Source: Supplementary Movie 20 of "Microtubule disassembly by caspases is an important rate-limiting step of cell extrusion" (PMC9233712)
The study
The authors film the notum, a single-layer epithelium on the back of the thorax, in living Drosophila pupae, and test how caspases and the cytoskeleton contribute to the expulsion of dying cells.

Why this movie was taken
It combines light-triggered caspase activation with a microtubule drug. Clones express optoDronc-GFP (Drosophila Caspase-9, activated by blue light) and p35, which inhibits effector caspases. Top row: control (probably mock-injected; the label says only "control"). Bottom row: pupa injected with colcemid, which depolymerises microtubules and also blocks mitosis. Left: merge; middle: E-cad-tdTomato (magenta in merge), marking cell junctions; right: optoDronc-GFP channel (green in merge), marking clone cells; cells without green are outside the clone. Microtubules are not labelled. Spinning-disc confocal, probably local projections around the apical plane. The printed clock runs from 0 to 198 min, about 2 min per frame; 0 is probably the onset of blue light. Scale bar 10 µm.

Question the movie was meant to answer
How do the shape and apical size of the clone cells change over time after light exposure, and does colcemid make a difference?

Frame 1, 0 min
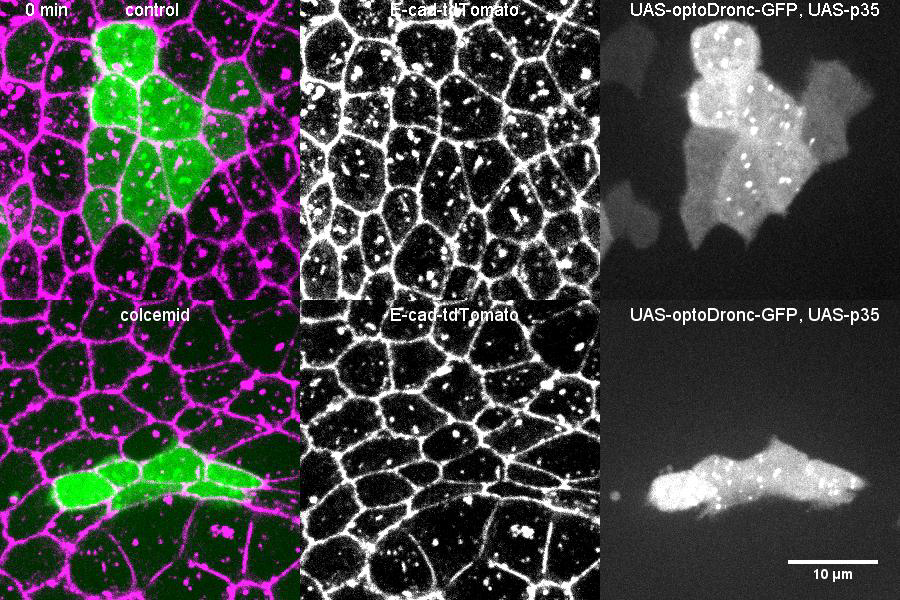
The notum is a single sheet of epithelial cells, held together near their apices by adherens junctions, where E-cadherin couples neighbouring cells and, inside each cell, connects to actomyosin. A dying cell normally leaves by shrinking its apical surface while its neighbours close over it, so the barrier stays sealed. Here, blue light should cluster and activate optoDronc, the initiator caspase, but p35 blocks the effector caspases it would switch on, so their usual cutting of cell components should be largely prevented. Colcemid then asks whether losing microtubules lets these blocked cells shrink anyway, which would suggest that microtubules normally help support the apical surface.

At clock 0 neither clone shows extrusion: E-cad outlines are continuous around the optoDronc-GFP cells, and control clone cells have broad polygonal apices much like their neighbours. Their unequal GFP suggests unequal optoDronc doses. The colcemid clone is smaller and already forms a narrow, elongated strip beside very large unlabelled cells. With no earlier frame, this could reflect tissue position, local stretch or the drug, including blocked division, so each clone is best judged against its own starting shape. Internal E-cad puncta, probably trafficking vesicles, occur in both tissues.

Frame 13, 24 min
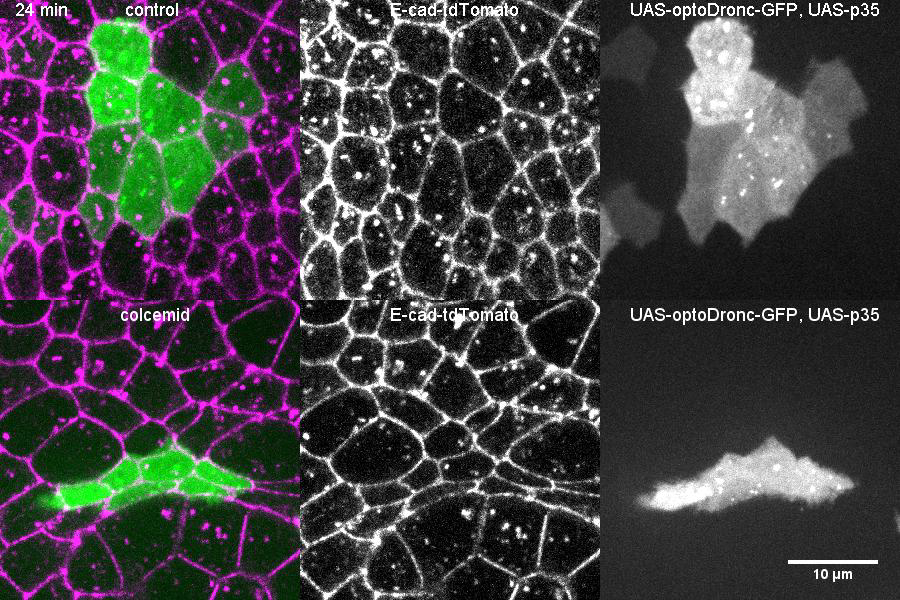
The colcemid-treated clone is starting to lose apical surface, while the control clone holds its own. The change is led by the colcemid cell with the most optoDronc-GFP, at one end of the strip: its E-cad outline flattens progressively over the 24 minutes, and the unlabelled cell above it widens into the space. The other clone cells change less. The highest caspase dose may therefore act first, though one cell cannot establish that. Without microtubules, this cell probably resists cortical contraction or pressure from neighbours less well. The frames cannot separate active constriction from passive squeezing. Its GFP also reaches past its junctional outline, probably because the cell body extends beneath a neighbour.

E-cad remains continuous around the narrowing cell, so it shrinks while still attached, and none has extruded. In control, even the brightest cells keep broad apices, consistent with p35 holding back extrusion. GFP spots were present at clock 0 and show no sustained increase, so they do not report optoDronc activation.

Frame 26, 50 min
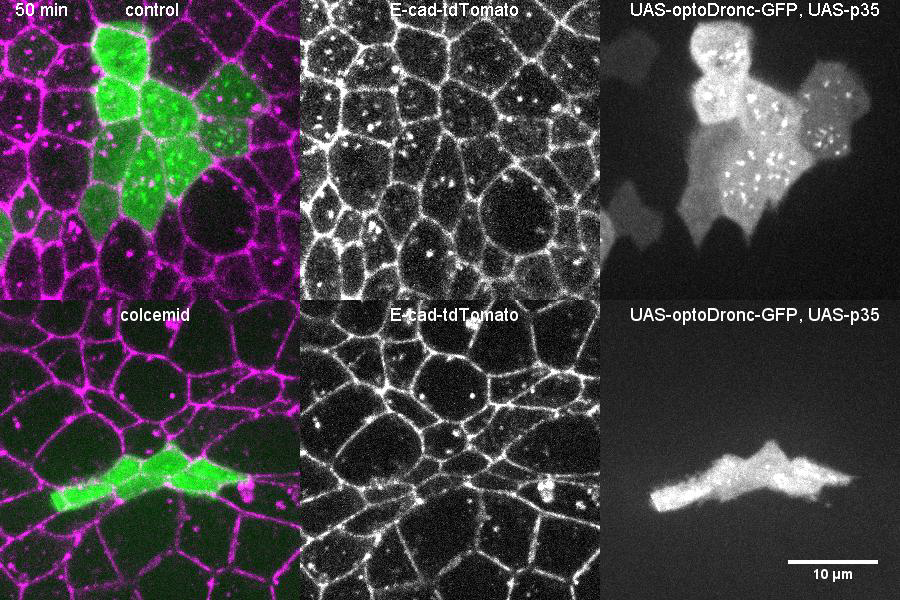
The control clone begins to shrink, but only in its brighter cells. Its five brightest kept their combined apical area to 24 min and have lost about a fifth by 50 min, the second-brightest nearly a third, while the dimmer clone cells have not shrunk. A high optoDronc dose may therefore drive slow constriction despite p35. A neighbour also deforms the clone: an unlabelled cell at its edge enlarges, rounds up and loses most visible E-cad puncta from about 36 to 42 min, very probably entering mitosis. Osmotic swelling and cortical tension usually drive such rounding, and the adjoining clone cell shortens beside it, so part of that cell's loss could be mechanical.

The colcemid clone is well ahead. Its junctional network stays connected, but it has lost almost 40% of its starting apical area, with the bright end cell and the central cell each down by about half. An unlabelled cell bordering the strip has nearly doubled its apex since clock 0, and another nearby becomes rounder. If they are entering mitosis, colcemid would block their spindles and hold them there, so compression by arrested neighbours remains a serious alternative to weakened apical support.

GFP spots have become more numerous in several control cells. About half overlie E-cad puncta, so many are probably vesicles, and they do not measure caspase activity.

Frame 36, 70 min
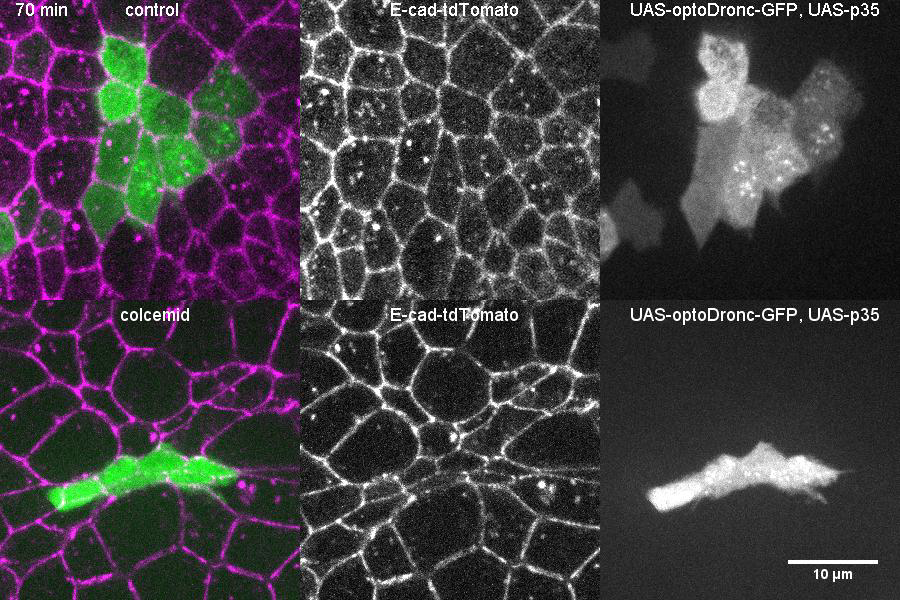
The control neighbour completes division while the colcemid tissue shows no division, confirming the mitosis inferred earlier. The rounded control cell elongates and pinches by about 54 to 56 min, and by 60 min a new E-cad junction separates two daughters. Its contractile ring probably pulled on adjoining junctions as it closed. The daughters are no longer rounded and the notch they made in the clone smooths out, yet the clone cell beside them does not regain its apical area. The push was thus probably temporary, while the cell's loss of surface is probably its own constriction. The round cell beside the colcemid strip has not divided, as expected if its spindle cannot form.

The colcemid clone shrinks more slowly than before, reaching about 45% below its starting apical area, with connected junctions and no extrusion. Persistently large, rounded neighbours keep compression plausible. The control clone follows behind: its five brighter cells are now about a third smaller than at the start, most clearly the top two, while the dimmer ones keep their area. Presumably intact microtubules therefore do not prevent shrinkage.

GFP spots fade in several control cells, so their earlier increase was not sustained. One of these cells reveals a round GFP-poor area from about 66 min, possibly its nucleus near the imaged plane.

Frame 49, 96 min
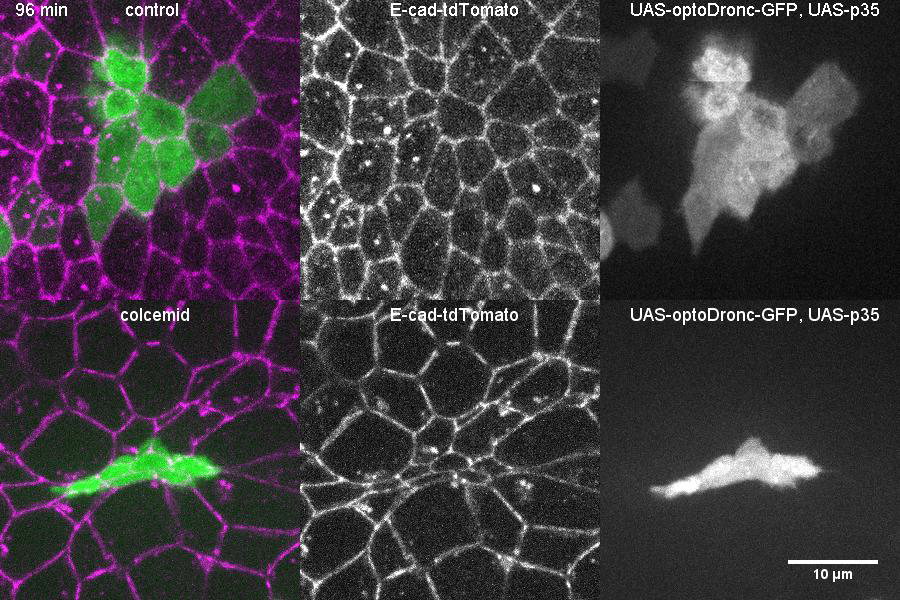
The colcemid clone constricts faster again and has lost about two thirds of its starting apical area. Its brightest end cell thins from a block to a sliver between about 72 and 96 min, while unlabelled neighbours close around it. The rest of the strip tightens into small, crowded outlines. E-cad still links the cells, so this is advanced constriction without completed extrusion. The once-rounded neighbour has not divided but now has straighter, more angular sides, so swelling by that cell is a weaker explanation for the renewed narrowing, though arrested neighbours elsewhere may still press.

The control clone constricts too, in proportion to its label. Its five brighter cells together have about half their starting apical area, the two brightest about 40% of theirs, while the four dimmer ones are unchanged as a group. GFP of the two brightest spreads into a fuzzy halo beyond their junctions, probably cell body bulging beneath neighbours as the apices shrink. OptoDronc dose may thus set constriction despite p35 and presumably intact microtubules; colcemid would then ease or hasten the process rather than be strictly required. The GFP-poor centre of one bright cell is probably its nucleus. GFP spots largely disperse elsewhere.

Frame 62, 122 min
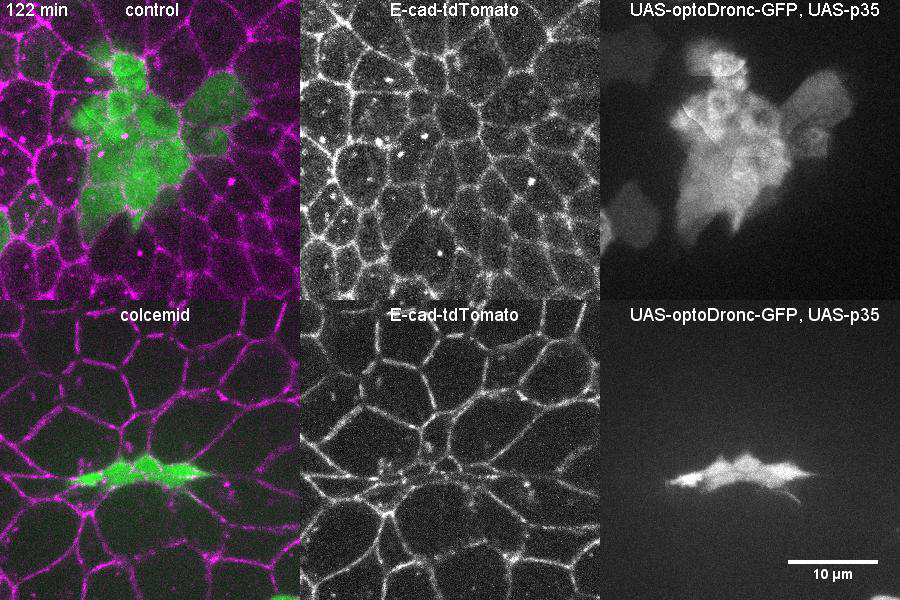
The colcemid clone has little apical surface left, about 28% of its starting area, and its constriction slows after about 104 min. The brightest end cell may now be sinking out of the apical layer. Its GFP broadens into a blurred bulge by about 104 to 108 min, then retracts to a small tip, while the strip shortens and its remaining apices crowd into a few narrow humps. Contraction or squeezing probably pushes cytoplasm below the junctions, but small E-cad outlines persist, so completed extrusion is not established. A thin GFP process also reaches beneath an unlabelled neighbour, perhaps a basal extension. An unlabelled cell touching the strip expands by about 40% over this interval and rounds. It may be taking up the surface the clone gives up, or pressing on it as an arrested cell would.

In control, the five brighter cells stop shrinking at a little under half their starting area, and GFP spreads beneath cells beside the two brightest, without comparable collapse. Below this clone, an unlabelled cell rounds, then widens and notches by 122 min, probably starting cytokinesis; a clone cell's GFP points into the notch, suggesting that the furrow pulls on it.

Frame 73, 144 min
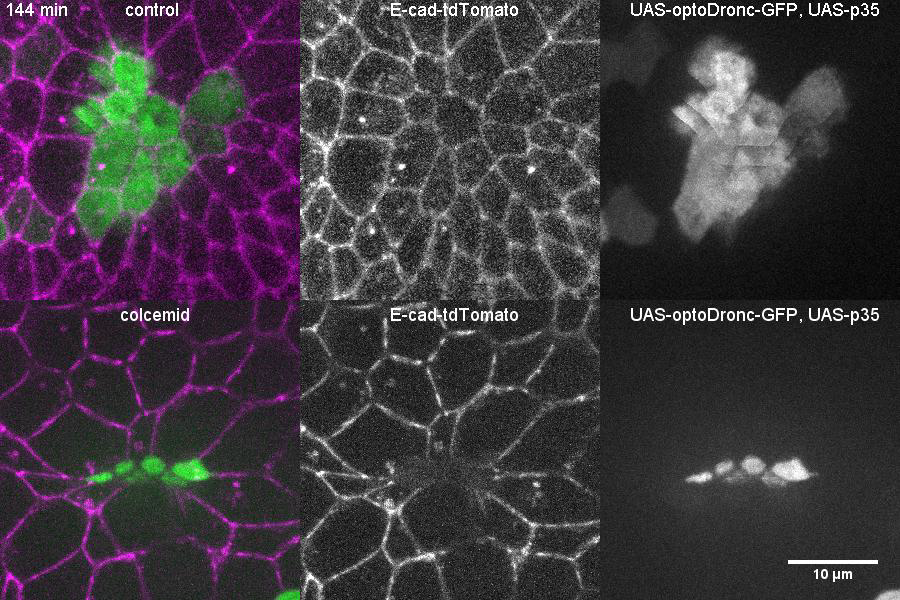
The colcemid clone has broken up as a continuous apical strip, and its cells are probably leaving the junctional layer. Separate tips stand out from about 130 to 134 min, joined only by dim GFP; those bridges brighten again at 136 min, then largely fade by 138 to 140 min as E-cad outlines among and around the tips turn to haze. The returning bridges suggest that the cells still meet just below and that depth shifts slightly between frames. The cells probably sink while neighbours converge over them. However, neighbouring junctions also vanish there and some dim elsewhere, so tissue bending or a shifted projection plane could contribute. With GFP persisting and no clear new junctions sealing the site, completed extrusion remains unproven.

The control clone keeps a connected network. Its brighter cells, still at about half their starting area, hold there rather than collapsing. The notched neighbour completes division by about 132 min; a new junction separates its daughters and the GFP point drawn into the furrow recedes, supporting a temporary pull by cytokinesis. Another unlabelled cell beside the clone enlarges by 140 to 144 min, possibly entering mitosis, so control tissue also presses on its clone without similar collapse.

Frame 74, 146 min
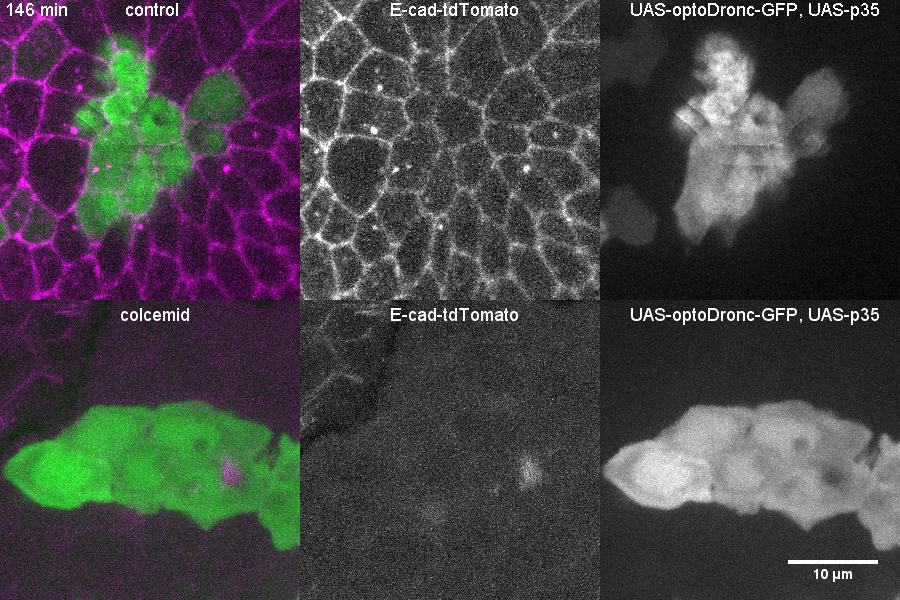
The colcemid clone has not regrown its apices. Its cells could not expand this much in two minutes while nearly every junction around them vanished, so the projection has almost certainly dropped below the adherens junctions. At this level, broad, touching, GFP-filled bodies, some with rounded brighter or darker areas that are probably nuclei, replace the small separate profiles. This is probably the same clone: its place and long axis match, and the brightest body lies at the end where the brightest cell sat. Its cells then kept large, unfragmented bodies beneath constricted apices, as expected if p35 limits dismantling. Some sideways drift is possible, since the labelled patch at the field's lower corner is missing in this frame. The last note's tips may therefore belong to cells still touching below, and some of the E-cad loss then probably reflected depth. Apical area can't be judged here.

In control, the clone stays connected, with its brighter cells still reduced. The unlabelled neighbour beside it becomes smoother and rounder, strengthening the case for mitotic entry.

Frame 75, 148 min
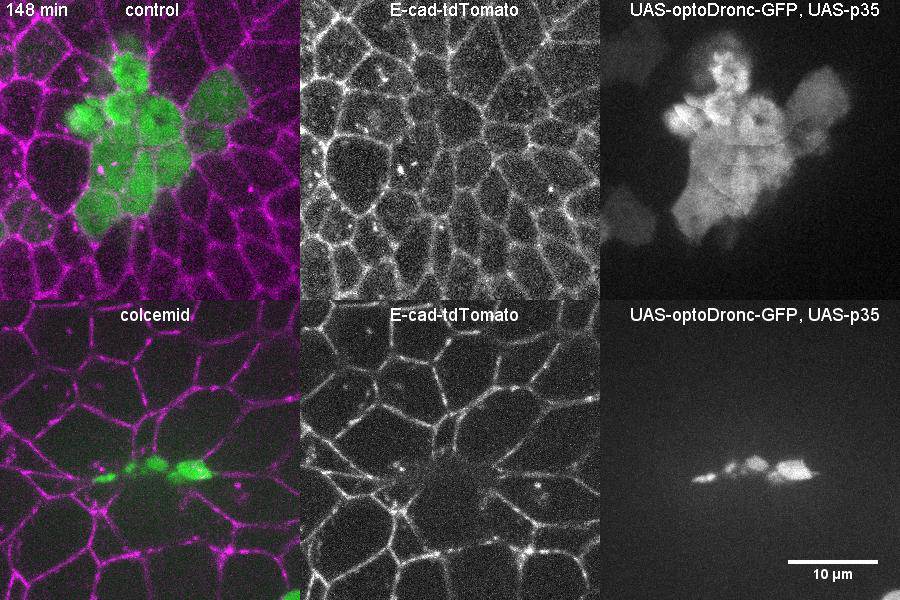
The colcemid clone is still constricted, so its apparent expansion at 146 min was not apical recovery. With the junctional plane back in view, its cells again show only four or five small, separate GFP profiles, while E-cad is sharp around the surrounding large cells. This supports the earlier view that narrow apical tips can sit above much broader bodies. However, GFP at the field's lower corner shows that other labelled cells lie nearby, so sideways drift remains possible.

E-cad stays faint immediately around the clone, even where more distant junctions are crisp, and neighbouring junctions point toward this site. The local surface has probably dipped as the cells constrict, carrying junctions out of the plane, though real junction loss is possible. No new junctions visibly seal the site, so extrusion remains unproven.

In control, the apices stay open, the brighter ones still well below their starting size. The brightest cells and one at the clone's edge show rounder GFP profiles, but straight seams now cut across the GFP where the projection switches depth, so these shapes need not be apical. The rounded unlabelled neighbour has not divided.

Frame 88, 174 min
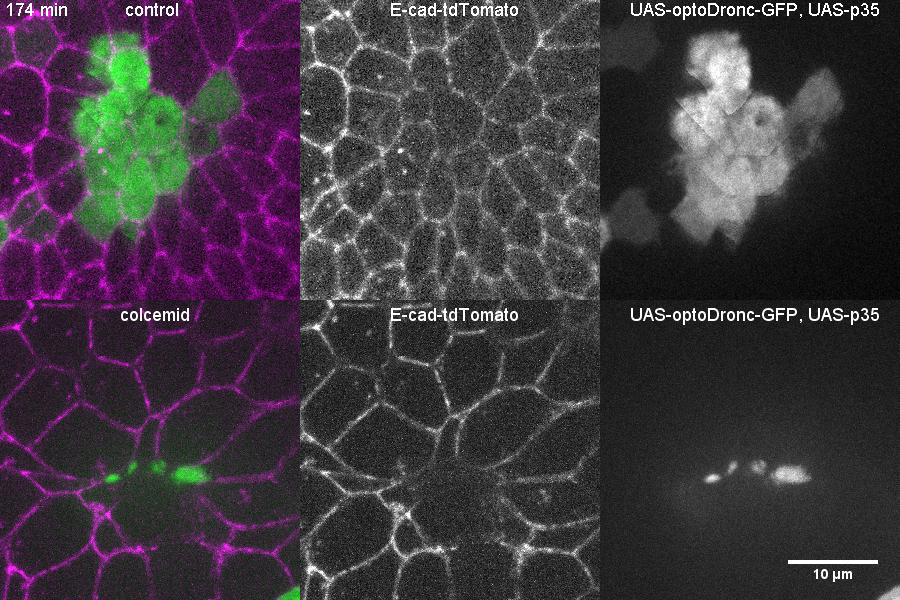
The colcemid clone stays collapsed without clearly finishing extrusion. Its small, separate GFP profiles keep shrinking and draw slightly closer, and the largest, after staying blocky to about 170 min, flattens into a spindle by 174 min. The cells probably keep constricting or sinking slowly, though a small change in depth could do the same. Nearby E-cad remains hazy, with surrounding junctions pointing toward the clone, so no new junctions visibly seal the site.

The control clone keeps a connected network, with its brighter cells near half their starting area. They alternate between small rounded GFP profiles and broader ones cut by straight projection seams, supporting a changing view of apex versus cell body rather than real regrowth. The larger of the dim outlying clone cells, stable until about 140 min, has lost roughly a quarter of its area by 174 min, so shrinkage is not confined to the brighter cells and may simply come later at low dose.

The rounded control neighbour pinches and divides by about 160 min, confirming mitosis, and its daughters then settle beside the clone. Control tissue thus continues dividing and exchanging forces with its clone without collapsing it, making ordinary mitotic pushing an insufficient explanation for the colcemid collapse, though sustained pressure from arrested cells remains possible.

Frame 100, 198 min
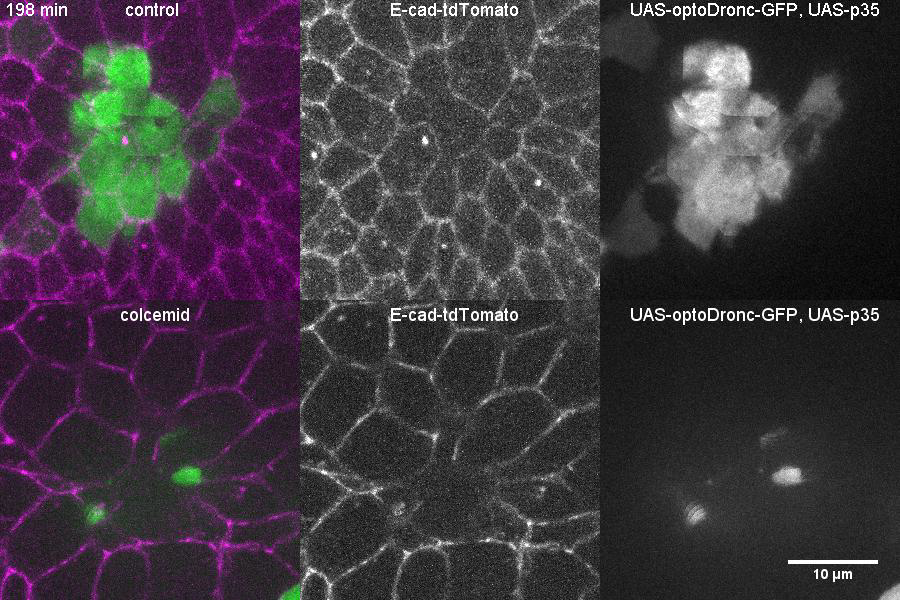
The colcemid clone is reduced to its last apical tips, while the control clone ends the movie as a connected patch. The three smaller colcemid tips dim and flicker: two are still visible at 196 min and almost absent at 198, so depth changes as well as sinking control what is seen. The largest shrinks but stays compact, so the collapse is uneven and unfinished. Nearby E-cad is still hazy, without a clear closing junction, so full extrusion remains unproven.

A separate GFP body appears beside the collapsed clone at 186 min, disappears at 190, returns, is gone at 196 and is back at 198. A tiny unlabelled cell there loses its sharp outline in several frames that show the body best, and regains an outline when the body is hidden. The view is therefore probably switching between that cell's apex and GFP lying beneath it, most simply a clone cell's body, though a fragment or a phagocyte carrying debris is possible. The tiny cell itself need not be constricting.

In control, a rounded unlabelled cell a little way from the clone divides between about 178 and 186 min. E-cad within the clone is now too faint, and its GFP too mixed in depth, to measure late apices well. Together, the two clones suggest that losing microtubules helps caspase-activated cells constrict earlier and further despite p35, although colcemid's effects on mitosis and neighbours, and different starting shapes, remain confounders.

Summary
Epithelial cells keep their apices open by balancing cortical contraction, adhesion to neighbours and, possibly, microtubule support. Blue light should activate optoDronc here, while p35 blocks the effector caspases. In control, the five brighter clone cells kept their apical area to 24 min, then lost about a fifth by 50 min, a third by 70 min and half by 96 min, where they levelled off; the dimmer cells held theirs to at least 96 min. The clone stayed connected to 198 min. Unlabelled neighbours kept dividing (about 54–60, 122–132, 160 and 178–186 min).

In colcemid, the clone began as a narrow strip and shrank from the start. It had lost about 20% of its apical area by 24 min, 40% by 50, 45% by 70 (a slower phase), 66% by 96 and 72% by 122 min. Its brightest end cell led. By 140–148 min only separate apical tips remained. Broad GFP-filled bodies, seen at 146 min in a deeper plane, suggest that cells persisted below. The tips dimmed and flickered to 198 min, but a compact GFP profile remained and no closing junction was visible, so completed extrusion was not shown.

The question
Partly. After light exposure both clones lose apical area, but the colcemid clone starts earlier and goes further: it shrinks within the first 24 min, when control does not, and collapses into tips after control has levelled off at about half in its brighter cells. Colcemid is therefore associated with earlier and stronger constriction despite p35, consistent with microtubules helping to resist it. In another movie from this study, an optoDronc clone without p35 fragments within about an hour as a sharp E-cad seam forms, whereas with p35 the labelled cells persist beyond 180 min and microtubule signal remains, so p35 alone strongly delays extrusion. One clone per condition, with different starting shapes and unknown relative optoDronc doses, cannot prove a colcemid effect. Blocked division and enlarged neighbours could compress the clone, and there is no colcemid clone without active optoDronc. E-cad haze, depth changes and GFP from cell bodies prevent reliable late apical measurements, including in control.

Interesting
In control, the brighter cells halve their apices while the dim ones do not change by 96 min. Constriction may depend on optoDronc dose, even with effector caspases blocked. In colcemid the brightest cell leads, but the dimmer ones follow without a clear order, as if losing microtubules lowers the dose needed. I am moderately confident, as few cells are involved and position could matter. Graded light, catalytically dead optoDronc and single-cell area measurements would test this.

Junctions point toward the collapsed colcemid clone while E-cad there turns hazy. The surface probably dips as the cells constrict, but true junction loss is possible; E-cad also weakens late in the control clone, so haze alone is not a colcemid effect. Full-depth stacks with a membrane marker and myosin reporter, plus laser cuts of nearby junctions, would separate bending, junction loss and tension.

A rounded colcemid neighbour at 70 min becomes angular by 96–122 min without dividing, and another unlabelled cell touching the clone doubles its apex between 50 and 122 min. They might be arrested or polyploid cells that press on the clone, or might passively fill the space it gives up; confidence is low. Histone and cyclin B reporters would tell, and blocking mitotic entry before adding colcemid would also test whether neighbour rounding drives the collapse.

